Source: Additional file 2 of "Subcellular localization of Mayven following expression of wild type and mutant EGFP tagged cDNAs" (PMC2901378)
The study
The authors put EGFP-tagged Mayven, an actin-binding protein of the BTB-BACK-Kelch family, into cultured glial and other cells, and ask where the protein goes in the cell. They compare the full-length protein with versions lacking particular domains, and also use drugs that disturb the cytoskeleton.

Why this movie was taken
It is the full-length (wild type) Mayven member of a set of three time-lapse recordings; the others show cells with EGFP alone and with a mutant Mayven. The cells are O2A-cmyc, a rat oligodendrocyte precursor line immortalised with c-myc, transiently transfected with pMayven-EGFP. The single grey channel is EGFP fluorescence, so brightness reports the tagged protein. One field, live, on a Nikon TE2000 with perfect focus. Images were collected every 3 min over 18 h; the text says the movies show selected images 5 min apart, so the exact interval between the 31 frames is uncertain. No clock or scale bar is visible in the supplied frames.

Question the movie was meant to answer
Where in a living precursor cell is full-length Mayven found, and does its distribution change over time as the cell and its processes move?

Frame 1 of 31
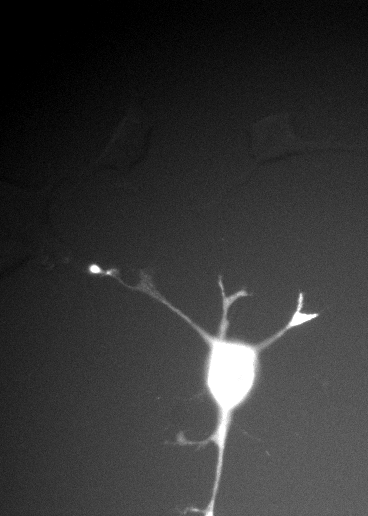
This oligodendrocyte precursor is in its exploratory, process-bearing state: several branched arms radiate from a compact cell body, the usual form of a cell that in tissue surveys its surroundings before migrating or contacting axons. In such cells, microtubules generally support the process shafts, while dynamic actin drives the spreading, splitting and retraction of growth-cone-like tips. Mayven can join that actin through its kelch repeats, while its BTB domain lets it pair with itself and other partners. The experiment asks whether full-length Mayven-EGFP follows the actin-rich ends as they move.

At the start, Mayven-EGFP fills the cell body and extends into every process, but unevenly. The forked, fan-shaped end of one upper arm and the terminal swelling of the longest arm are much brighter than the thin shafts leading to them, whereas the branches of the short arm between them are only modestly labelled. So accumulation already differs from tip to tip, perhaps with each tip's actin activity. Thicker cytoplasm would also look brighter here, so enrichment is not proven without the EGFP-alone control, and the saturated cell body hides any internal pattern. The neighbouring cells are barely visible, presumably because they were not transfected.

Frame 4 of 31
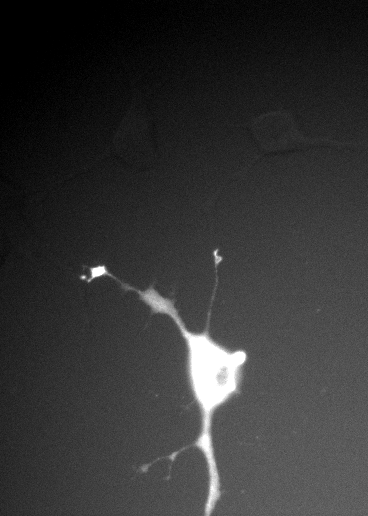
The cell is pruning and rebuilding its arms, and Mayven-EGFP stays concentrated at the ends. The arm with the bright forked tip reshaped that tip but stayed extended until frame 3, then collapsed within one frame interval. A bright knob now sits at its former base and no bright fragment remains outside, so the cell probably reeled in the tip with its Mayven, by actomyosin contraction after adhesion was lost. A separate bleb is possible. In that same interval the body jumped about a quarter of its diameter toward the longest arm, whereas the unlabelled neighbours barely moved. The collapsing arm had probably been holding the body against the pull of the others.

Meanwhile the short arm lost its side branch and lengthened into a thin shaft with a small, brighter hooked tip. The longest arm's tip split and regrouped, staying intense, while cytoplasm collected in a swelling nearer the body. That swelling is broader yet dimmer than the tip, which favours real enrichment over thickness, though not conclusively.

A dim patch in the body from frame 2 onward suggests Mayven is excluded from part of the nucleus or a vacuole.

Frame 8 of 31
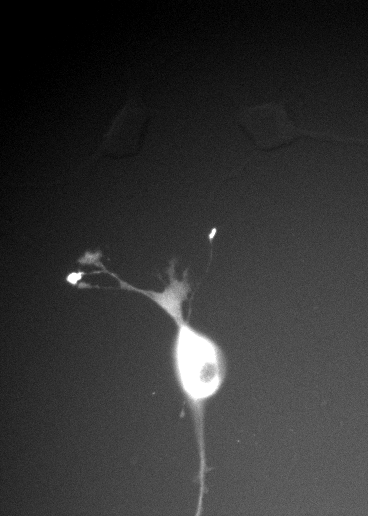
The cell is polarising: it withdraws branches from the trailing process and builds new ones on the opposite, longest arm, while its body advances, not steadily, that way. The body first slumped rearward in frame 6, funnelling into the trailing shaft up to the side branch's root, then recovered and by frame 8 stood about a quarter of a diameter ahead of its frame 4 position. The trailing side branch shortened frame by frame to a stub by frame 7 and is now gone, leaving a thinner, dimmer process. The knob from the collapsed arm merged into the body, supporting reabsorption over blebbing. Actomyosin contraction probably drives this withdrawal, while actin assembly spreads the fingered fan now growing near the body.

The longest arm also refined its end, with dim fans and fine branches forming around a compact Mayven-rich tip. The thin arm's hook condensed into a bright bead while its shaft faded. Mayven therefore does not label every active protrusion equally: the new fans are dim, the compact tips intense. This weakens the idea that brightness simply tracks actin activity; Mayven may collect in particular, longer-lived actin structures, or rounded tips may simply be thicker than flat fans.

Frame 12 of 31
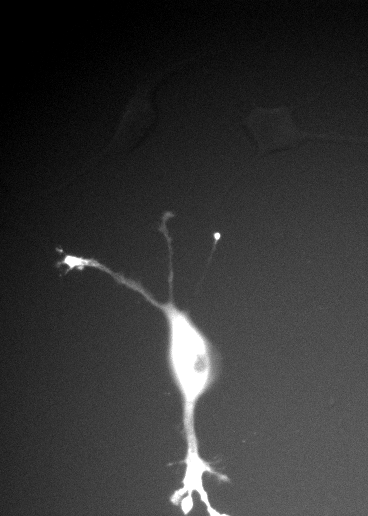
A Mayven-rich mass is moving bodyward along the trailing process while the front reorganises. The process ran out of view until frame 10, with only a dim fan and spikes along its shaft. In frame 11 a very bright, branched mass entered from its far end, and by frame 12 it reached the site where the fan had stood, making a bright branch point with knobbed branches and a thicker shaft. The distal process may be shortening under actomyosin tension, or labelled cytoplasm may be flowing in and filling branches the fan had already started. Its earlier position is unseen, so the two cannot be told apart.

At the front, the body stretched into the swelling, and the fan there travelled outward, leaving a thin new process with a small, dim tip. The longest arm simplified: its lower branch disappeared, and its compact tip joined the neighbouring fan as a bright, spiky ending. So the earlier contrast between compact and spreading tips was too sharp: Mayven-rich tips can open out again, whereas this newly formed tip stays dim, suggesting that tip history matters. The bead on the fading thin arm barely moved, probably still anchored.

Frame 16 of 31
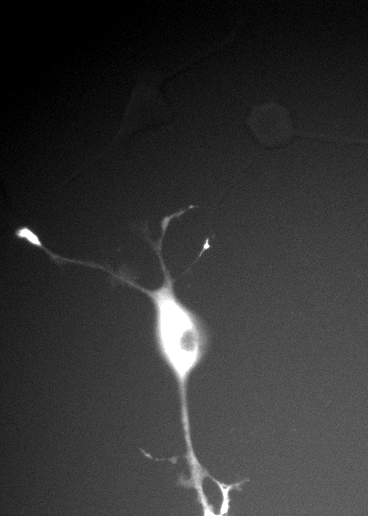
The cell is pushing its longest arm outward and moving its body the same way. The arm's Mayven-rich tip split into two bright prongs, then regrouped. A bead briefly lay ahead of it, probably joined by a thread too thin to see, before a single compact tip reached that position. The shaft behind thinned and dimmed, so Mayven travels with the advancing tip or is continually recruited there. Intense labelling thus accompanies advance as well as retraction.

At the rear, the bodyward movement of Mayven-rich material stopped. The branch point stayed nearly still while the body moved away, stretching the process between them, so this site is probably anchored. The bulbous branch was gone by frame 14, either absorbed or carried back out of view, and a side branch lengthened and curved into a loop. The branch point dimmed, which suggests that Mayven-laden cytoplasm spread into the branches.

The thin arm's bead split, recondensed and grew fine spikes on a more visible shaft, so it is a live tip, not a residue. The newer middle process forked but stayed mostly dim, again separating Mayven enrichment from protrusion itself.

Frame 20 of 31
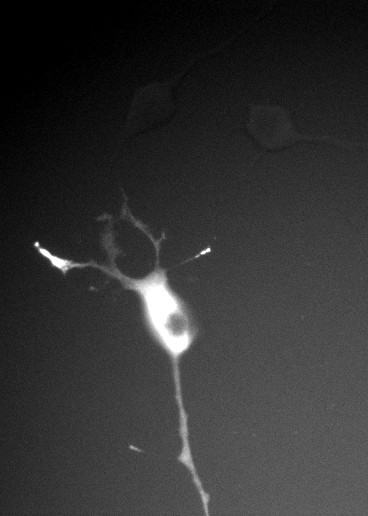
The cell is redistributing its protrusions while its body keeps advancing toward them. The longest arm first pushed its compact Mayven-rich tip farther out, with a dimmer knob ahead, then by frame 20 had abruptly shortened, drawing the tip into a beaded, spiky streak. Its label stayed intense through the reversal, so Mayven is retained or locally renewed at this end, perhaps on actin bundles, whether it grows or retracts.

Nearby, a dim fan on that arm's shaft lengthened into a new process, while the middle process withdrew its outer branch and extended the other. The withdrawing tip brightened briefly in frame 19, then dimmed as it shrank, fitting compaction of labelled cytoplasm and tempering my suggestion that tip history sets brightness.

At the rear, the loop closed into a bright web, its branch was probably absorbed, and the bright mass passed outward along the shaft, out of view. A side-branch tip remains bright beyond an almost invisible thread, probably still anchored.

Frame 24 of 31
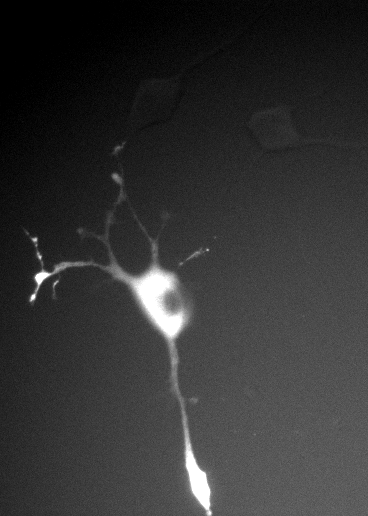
The cell's advance slows while it remodels both ends: the body moved forward again in frame 21 but gained little after that. At the front, the longest arm's retracted streak rounded into a bead by frame 21, then re-expanded through a tangle of fine spikes into a bright node with two beaded branches. Mayven-EGFP entered these thin branches, so the bright pool is not confined to rounded, thick tips. This strengthens the case for binding to actin bundles there, without proving it.

The newer process on that arm's shaft straightened and met the middle process, closing a loop. Contact, crossing and fusion cannot be told apart here. Beyond the meeting point, a knobbed thread has by now almost reached the pointed end of an unlabelled neighbour, too close to say whether they touch. The thin arm's bead dispersed along a fading streak.

At the rear, the side branch I called anchored shrank to a stub by frame 22, so it was withdrawn after all. A Mayven-rich mass then re-entered and moved inward as a spindle. This pool has now travelled both ways along the process, so either hauling in of the distal process or back-and-forth flow of cytoplasm would explain it.

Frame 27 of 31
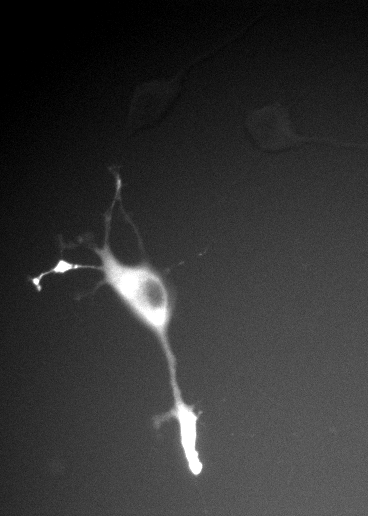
The cell is now releasing its rear, the step that lets a migrating precursor bring its trailing process along. A Mayven-rich strand still tied the spindle to something beyond view in frames 25 and 26; by frame 27 the whole mass lay inside, round-ended, with only a faint thread behind it, probably a retraction fibre. Such abrupt recoil fits lost adhesion plus actomyosin tension, and supports hauling in over back-and-forth flow for this episode. The mass shortened into a blunt rod and reached the shaft site where a dim fan had formed just before. As the rear let go, the body made its largest step of this interval, over a quarter of its diameter, much as it had jumped when the first arm collapsed. Most of the body is no longer saturated, yet the rod, about a third as wide, is saturated throughout, so thickness alone is unlikely to explain its label.

At the front, the longest arm withdrew one beaded branch and extended the other, its Mayven pool remaining bright behind a thinning shaft. The thread drew back from the neighbour, keeping a short stalk beyond the loop, so no lasting contact formed.

The dark oval travels with the body and, with less saturation around it, now spans about half the body's width, making a Mayven-poor nucleus likelier than a vacuole.

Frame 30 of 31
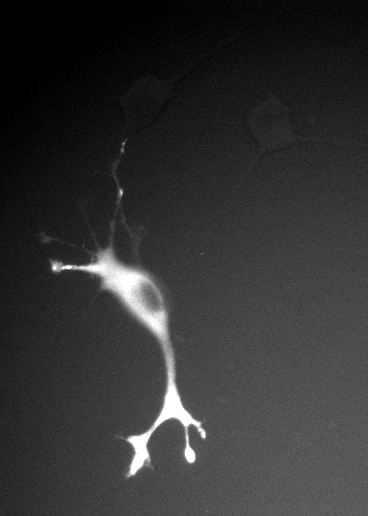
The cell has stopped hauling in its rear and is turning it into a branched, spreading end. By frame 28 the retracted Mayven-rich rod had divided among three branches. The dim fan brightened as the rod thinned to a stalk with a bulb, then extended outward through frame 30, while the bulb shrank and the third branch became a beaded thread. Label probably flowed from the rod into the fan along with cytoplasm and actin, so access to an existing pool may matter more than tip history. My reading of rear release as a step toward forward migration now looks incomplete: the body stopped advancing and by frame 30 had stretched and dimmed, tapering into a thicker trailing shaft, perhaps an early shift in polarity. The rear node, fan and bulb stay saturated although each is far narrower than this mostly unsaturated body, which again favours real enrichment.

At the front, the longest arm's node emptied as its tip filled, then the arm shortened with a smaller, dimmer tip and a thicker base. Some Mayven therefore probably returned bodyward, so this pool is not always retained at the tip. The dim beaded thread beyond the loop, now carried mainly by the newer process, meanwhile grew back almost to the unlabelled neighbour, without clear contact.

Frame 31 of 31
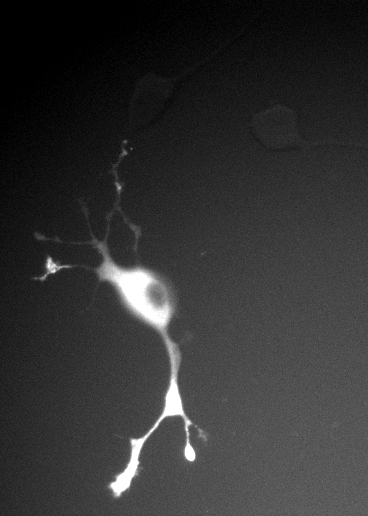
The cell ends the movie still extending both poles, with Mayven-EGFP gathered again at selected tips. The longest arm's thick base emptied into a thread while its end reopened as a bright, branched cluster with a beaded twig. Its bodyward return of label was therefore brief, and delivery along the shaft or recapture by tip actin probably refilled the end.

At the rear, the fan grew outward into a Mayven-rich club, whereas the beaded branch lost most of its label and the bulb barely changed, so sister branches seem to draw unequally on one pool. The body rounded up and the trailing shaft narrowed, perhaps through cortical contraction, which weakens my suggestion of a polarity shift. The thread beyond the loop remains dim and beaded near the neighbour, without clear contact.

Overall, full-length Mayven is found in the cytoplasm, sparse in the probable nucleus, and shifts repeatedly among dynamic process ends. In the companion EGFP-alone recording the tag fills the cell body with no dark oval, and most process ends are fans dimmer than the body. Both the oval and the intense tips are therefore probably Mayven's doing. The controls are not matched in exposure, and a few compact EGFP tips also brighten, so thickness still contributes.

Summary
This oligodendrocyte precursor advances by exchanging processes while Mayven-EGFP moves among their ends. Times are frame numbers because the interval is uncertain. In frame 1 the cell has branched arms with two especially bright tips. It collapses one arm by frame 4, then builds a fingered fan beside the longest arm by frame 8. Its body moves about two diameters toward these processes by frame 27, in uneven steps; two of the larger ones coincide with the arm's collapse (frames 3–4) and the rear's release (frames 26–27). The longest arm's Mayven-rich tip splits, extends, shortens and re-branches, but label mostly gathers near its end. At the rear, a bright mass enters view by frame 11, leaves by frame 19, and returns by frame 24. By frame 27 it lies wholly inside view as a blunt rod, then by frame 31 label occupies a branch node, an outgrowing club and a bulb. Actin assembly probably drives the extensions and actomyosin the withdrawals, with Mayven binding actin at some tips. Neither force nor actin is labelled, so this mechanism is inferred.

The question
Largely answered for location, not for mechanism. Full-length Mayven is found throughout the cytoplasm and most strikingly at selected process ends (frames 1, 8, 20 and 31), with a dark oval in the body where label is sparse. Its distribution clearly changes: pools move with tips, spread into branches and regroup (frames 20–24 and 27–31). Bright tips occur during extension and retraction, while other new processes remain dim (frames 8 and 20), so movement alone does not predict enrichment. In frames 27 and 30 narrow rear structures are saturated while most of the thicker body is not, which argues against thickness alone. The companion recordings agree: EGFP alone fills the body, and its tips are mostly dimmer than the body, while the SH3 mutant stays in a ring around the nucleus and hardly enters processes. The movie cannot show that Mayven binds actin at tips or drives protrusion. Saturation, unmatched exposures, one expressing cell and overexpression limit it, and a few compact EGFP-alone tips also become bright.

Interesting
1. Neighbouring processes differ greatly in Mayven: compact tips are bright beside dim fans in frame 8. Tips may differ in actin architecture, in supply or in thickness. The difference is certain, its cause is not. Co-imaging LifeAct and a volume marker, then photobleaching tips, would separate binding, thickness and delivery.

2. The retracted rear became a new branching site, with a bright rod in frame 27 and a growing club by frame 31. Twice a dim fan formed on the trailing shaft just before a bright mass arrived at that site and branched (frames 10–12 and 26–28). Stored cytoplasm or actin may fuel regrowth there. I am confident of the sequence, moderately so of label transfer. Photoconvertible Mayven in the rod, with a myosin II inhibitor in parallel, would test transfer and contraction.

3. A dark oval travels with the body (frames 8–31). It is probably the nucleus, implying poor nuclear entry: it looks small early on because saturation hides its edges, but later spans about half the body's width, and an unsaturated EGFP-alone cell has no such gap. A DNA dye would confirm it; if nuclear, an export inhibitor would distinguish export from exclusion.

